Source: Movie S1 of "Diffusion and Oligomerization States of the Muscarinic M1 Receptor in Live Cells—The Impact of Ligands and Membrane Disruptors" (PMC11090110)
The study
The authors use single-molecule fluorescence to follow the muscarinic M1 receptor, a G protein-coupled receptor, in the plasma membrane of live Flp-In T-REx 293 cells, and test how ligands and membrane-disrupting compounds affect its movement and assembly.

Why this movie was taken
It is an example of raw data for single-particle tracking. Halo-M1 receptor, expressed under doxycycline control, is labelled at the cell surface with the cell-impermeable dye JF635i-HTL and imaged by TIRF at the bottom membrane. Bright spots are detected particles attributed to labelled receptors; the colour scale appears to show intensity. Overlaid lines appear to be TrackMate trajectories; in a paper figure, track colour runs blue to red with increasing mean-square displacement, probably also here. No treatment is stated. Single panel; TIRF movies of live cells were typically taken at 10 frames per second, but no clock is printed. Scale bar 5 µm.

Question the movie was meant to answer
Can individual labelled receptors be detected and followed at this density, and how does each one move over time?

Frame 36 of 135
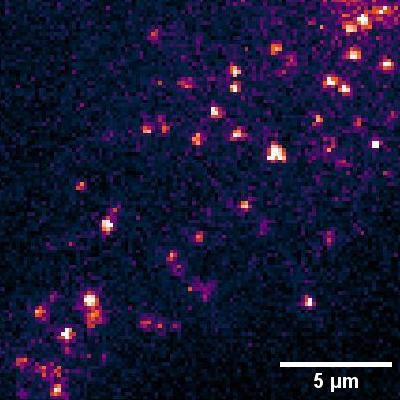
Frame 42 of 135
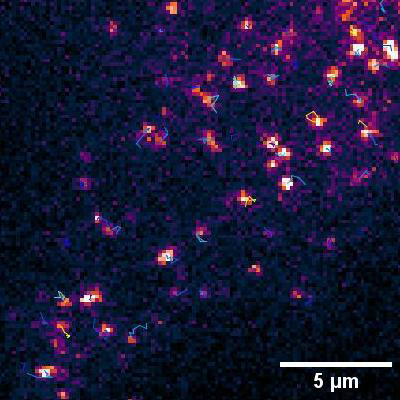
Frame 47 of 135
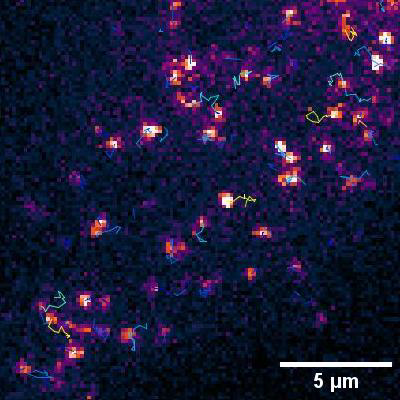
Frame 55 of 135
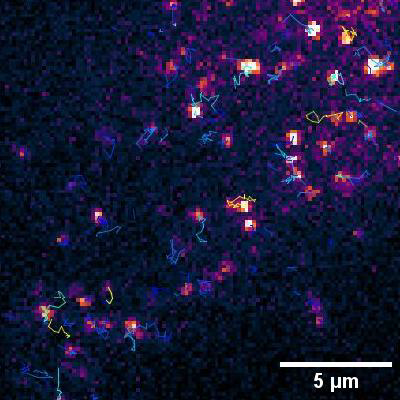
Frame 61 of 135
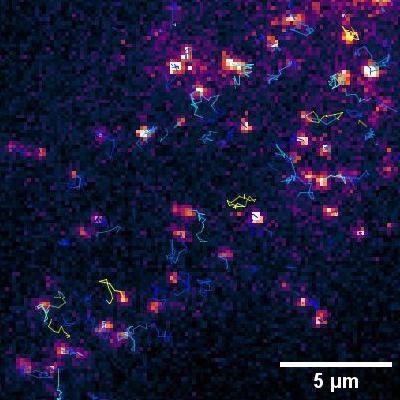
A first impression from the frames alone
The same lower-left site is occupied early and again late. The notes describe a slow bright receptor here early (frames 36 to about 55) and a held one late (frames 101-135) without linking them. In the sampled frames both lie at the same place to within about 0.2 µm, and the site is dim, empty or ambiguous for much of the time between. Either one receptor stayed put through a long dark period, or a fixed membrane site catches different receptors in turn. The second reading would mean the trap outlives its occupant, which is the more interesting biology.

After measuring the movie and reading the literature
Same small membrane patch occupied twice, seconds apart
A nearly motionless fluorescent receptor spot sat in one patch of membrane, vanished for 43 frames (about 4 seconds if the usual 10 frames per second applies), and then a nearly motionless spot sat about one camera pixel away; this happened at 1 of 11 comparable sites in one movie, and cannot be told apart from coincidence or from one dye going dark and coming back.

What cannot be tested comes first: this file cannot show whether one receptor or two used the site, because there is one dye colour, one cell and no measured dark-time distribution for live cells. No lasting trap is claimed.

The movie shows labelled M1 receptors in the bottom membrane of one cell. The first reader saw a held spot at a lower-left site early and again late. The file is out of order: frames 1-35 are the overlay-free copy of frames 101-135. Both episodes lie in the true run, 36-135.

Seen: a spot is present in 20 of 20 frames at 36-55, absent for 56-98, and present in 36 of 36 at 100-135. Passers-by stay at least 0.37 µm away. At 10 frames per second the gap is 4.3 s; no clock is printed. After the early spot settles, the two positions differ by 0.16 µm, one camera pixel, which drift does not explain. The exact same point is refuted by the reader's own criterion; the same 0.2 µm patch is not. Before frame 43 the early spot was further off.

Is it unusual? All 63 dwells give four re-occupied pairs: not more than the movie's density map predicts (2.1, P=0.16), though more than local jitter (0.7, P=0.006). Restricting to tight long dwells leaves this single pair at P=0.000-0.038, but tighter limits remove it and looser ones raise P to 0.39. Of 11 tight sites with at least 22 later frames, this is the only one refilled steadily. That speaks against traps being common here, and equally against frequent long dye blinking. My simulation failed to match the movie and is set aside.

Explanations, all inferred: coincidence of two slow receptors about 55%; one receptor going dark and returning about 30%; persistent trap about 15%. A confined receptor could creep 0.16 µm in four seconds, and other held spots creep similarly. Fixed-cell bleaching averages 14.7 s, and the two example traces show no long dark return.

The paper reports the confined state and cites hotspots, but the passages read, Figures 1-4 and the supplement show no site-revisit analysis. Confinement hotspots mapped from many trajectories are established (PMC9320997). The two other movies cannot test repetition. This is one real, ambiguous event of a known kind.

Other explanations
1) A fixed trap catching receptors in turn (about 15%, lowered after; inferred). For: 0.16 µm separation, both dwells tight (rms 1.9 and 1.4 px), small P in the tight long sets. Against: 1 of 11 tight sites, a real offset, no excess over density map for all dwells. (351.8, 51.8), occupied 7 frames, dark 22, then occupied, is at most a partial parallel. 2) One receptor whose dye went dark (or left the TIRF field axially) for 43 frames and came back (about 30%, inferred). For: loss in one frame at 55→56; overlapping brightness; free spread at D1 about 0.013 µm²/s over 4.3 s is about 0.47 µm, so a 0.16 µm shift does not exclude it; other held spots shifted about 1-3.6 px over comparable lags; in fixed cells the paper's mean bleaching time is 14.7 s, so loss after 2 s is not typical bleaching. Against: no dark frame in 20 early or 36 late frames; no steady return at the other 10 tight sites; the 2 example fixed-cell traces in Figure 3B show no long dark return. Dark runs inside tight dwells were at most 2 frames, but the linker cannot bridge longer ones, so that limit is built in. 3) Dye stuck to glass or membrane: reported minimal in the supplement; not excluded for one spot. 4) Duplicated frames, drift or overlay as the cause: rejected.

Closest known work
Nearest opened: PMC9320997 (matching passages read) maps overlapping confinement zones from many trajectories as hotspots and cites Sungkaworn et al. 2017 on GPCR hot spots; same idea, shown there with many tracks, here one pair. Left as new: only this instance for M1, unproven. PMC11090110 (opened, source): confined state and hotspots mentioned, no revisits found. PMC3605596 (opened, passages): M2 receptors, Brownian, D about 0.1 µm²/s, no evidence of clustering; its few static spots are attributed to non-specific dye. PMC4648588 (opened, keyword search gave no match; abstract seen): immobile EGFR in clathrin-coated pits, a candidate trap type. PMC10170156 (opened, no keyword match; abstract seen): EGFR confined by tetraspanin nanodomains. PMC9307273 (abstract only): CCR5 motion by TIRF.

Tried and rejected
Splice: present (1-35 = 101-135) but does not create the pair. Drift rejected. Overlay bias rejected: late positions agree with the clean copy. Early brightness comparison weak because of saturation. A three-state random-walk simulation with approximate rates gave no tight re-occupied pair in 30 runs but made 121 dwells versus 63 observed and 0.6 tight dwells versus 11, so it is not used as a null. First photometry script stopped at the drift step; its occupancy output, printed before, is used. Threshold sweep: result is not stable, 0 pairs at rms ≤1.7 px and P up to 0.39 at loose cut-offs. Same-receptor test by dark runs limited by the linker.

